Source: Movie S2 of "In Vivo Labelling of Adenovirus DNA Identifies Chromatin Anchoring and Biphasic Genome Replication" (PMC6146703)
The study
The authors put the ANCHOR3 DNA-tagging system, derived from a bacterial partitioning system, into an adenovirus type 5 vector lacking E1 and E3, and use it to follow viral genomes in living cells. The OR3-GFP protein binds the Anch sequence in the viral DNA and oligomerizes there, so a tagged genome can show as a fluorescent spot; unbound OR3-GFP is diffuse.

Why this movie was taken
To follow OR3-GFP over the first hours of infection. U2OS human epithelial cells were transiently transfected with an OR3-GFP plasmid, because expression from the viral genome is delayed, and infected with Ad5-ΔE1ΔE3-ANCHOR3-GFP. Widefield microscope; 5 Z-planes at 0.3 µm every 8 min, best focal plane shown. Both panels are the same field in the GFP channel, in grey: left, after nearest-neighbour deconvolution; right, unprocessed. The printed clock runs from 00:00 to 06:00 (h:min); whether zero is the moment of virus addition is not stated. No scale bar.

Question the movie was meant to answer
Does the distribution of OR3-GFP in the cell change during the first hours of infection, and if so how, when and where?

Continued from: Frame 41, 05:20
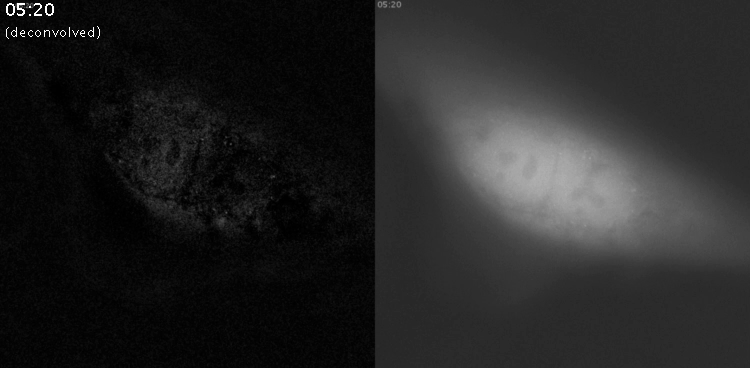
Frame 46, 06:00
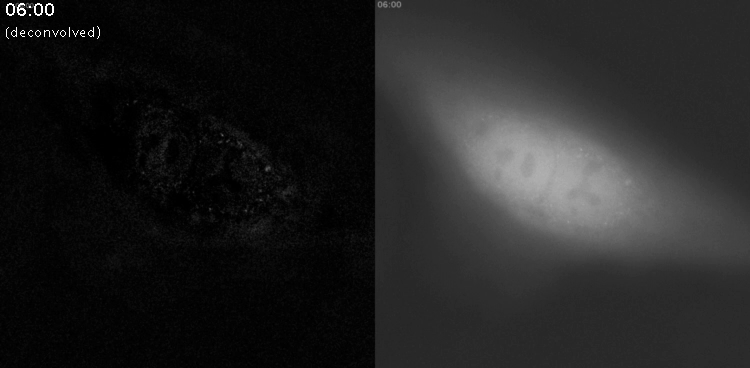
OR3-GFP ends the recording held at compact sites along the second nucleus's rim, most probably on incoming viral genomes, while most of the protein remains diffuse. At 06:00 deconvolution strips away most of the diffuse signal, yet four or five points stand along that nucleus's upper edge and a sparse row follows its lower edge. The brightest also appear in the unprocessed panel, and the upper group is among the brightest it has been, by a modest margin over 03:12. OR3-GFP may therefore still be accumulating on DNA, though visibility varies with focus and newly exposed genomes are not established. The first nucleus's points remain weaker.

The outer spot, still compact and in both panels, has crept farther around the nuclear tip and now lies at its edge. Because it slides relative to the nucleus and the other sites, it is more probably an aggregate or a cytoplasmic cluster than a fixed genome.

Both nuclei still outshine the wider cytosol, but at the envelope the first exceeds its immediate surroundings only slightly. OR3-GFP thus goes from diffuse and partly excluded from nuclei to somewhat nuclear, with a first recurring site from 01:20 and several perinuclear foci from about 03:04. Without a time-matched uninfected cell, infection-independent nuclear entry remains possible. No focus expands like a replication compartment.

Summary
Adenovirus DNA becomes visible here only when OR3-GFP, already made from a plasmid, can reach and oligomerize on the Anch sequence of an opened particle. At 00:00 this probably binucleate U2OS cell held the protein diffusely, with both nuclei slightly dimmer than the adjacent cytosol and nucleoli dimmer still. Over the first half hour the nuclei migrated and turned, the first by about three fifths of its diameter, and by 00:32 the cell had pulled in one arm. From 01:20 a faint point recurred just inside the second nucleus's upper envelope, in both panels, and moved with the nucleus. By 03:04 to 03:12 it had become a group there, with more foci at the lower edge. These persisted to 06:00 and brightened modestly, with weaker ones at the first nucleus. They are most probably exposed incoming genomes. A larger spot at the second nucleus's outer end slid around the nuclear tip and is more likely an aggregate or cytoplasmic cluster. Meanwhile both nuclei brightened by about half while the whole cell's signal stayed nearly constant and its footprint shrank by about a fifth. No focus enlarged into a replication-like domain. Deconvolved brightness swung throughout, so the trends in diffuse protein rest on the unprocessed panel.

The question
Yes, the distribution of OR3-GFP changes, in two ways. First, part of it gathers into small foci: one recurring site from 01:20, several from 03:04 to 03:12 onward, mainly at the second nucleus's rim, with no sign of a focus before 01:20. Second, diffuse protein shifts modestly from partly excluded to partly nuclear. The second nucleus lost its deficit by about 01:30 and was brighter than the cytosol at its lower edge from about 02:00. The first lost its deficit gradually and exceeded its immediate surroundings only slightly after 05:20.

The foci are well placed in time and space, and their cause is partly supported by companion movies. In a cell given the same vector, at about three hours, OR3-GFP rim dots mostly coincide with TAF-Iβ, which marks incoming adenovirus chromatin (PMC4557953). With a vector lacking Anch, TAF-Iβ dots ring the nucleus without matching OR3-GFP dots, and a mock-infected cell has none at the rim, although a bright OR3-GFP spot lies just outside its nucleus. For the diffuse shift the cause is open. This is one cell, viral DNA has no second label, clock zero is undefined, and focus and cell shape vary.

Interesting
The two nuclei lose their deficit at different times despite sharing cytosol. Each envelope may set its own entry or retention: adenovirus uncoating displaces nucleoporins and raises pore permeability (PMC3814595), and foci are most numerous at the nucleus that filled first. But the cell is also thickest between the nuclei. Moderate confidence in the asynchrony, low in the cause. Test: photobleach each nucleus, with an inert probe of similar size and uninfected binucleate cells.

Most foci stay at the rim for nearly three hours. Genomes may be tethered beneath the envelope, or DNA may be held in particles at pores; other work also found confined movement of incoming chromatin (PMC4557953). Confident in position, low confidence in mechanism. Test: confocal tracking with labelled capsids, lamin and protein VII.

The cell narrows around its nuclei as they brighten. Contraction, perhaps from light stress or ordinary movement, would thicken this region and exaggerate nuclear enrichment, though deeper nucleolar contrast and the change at the envelope suggest some real entry. Confident in the narrowing, unsure of its share. Companion cells at about three hours show brighter nuclei with either virus and a dimmer nucleus after mock infection, so infection may promote entry without Anch DNA, but that is one cell each. Test: normalize to a volume dye, with mock-infected and low-light controls.

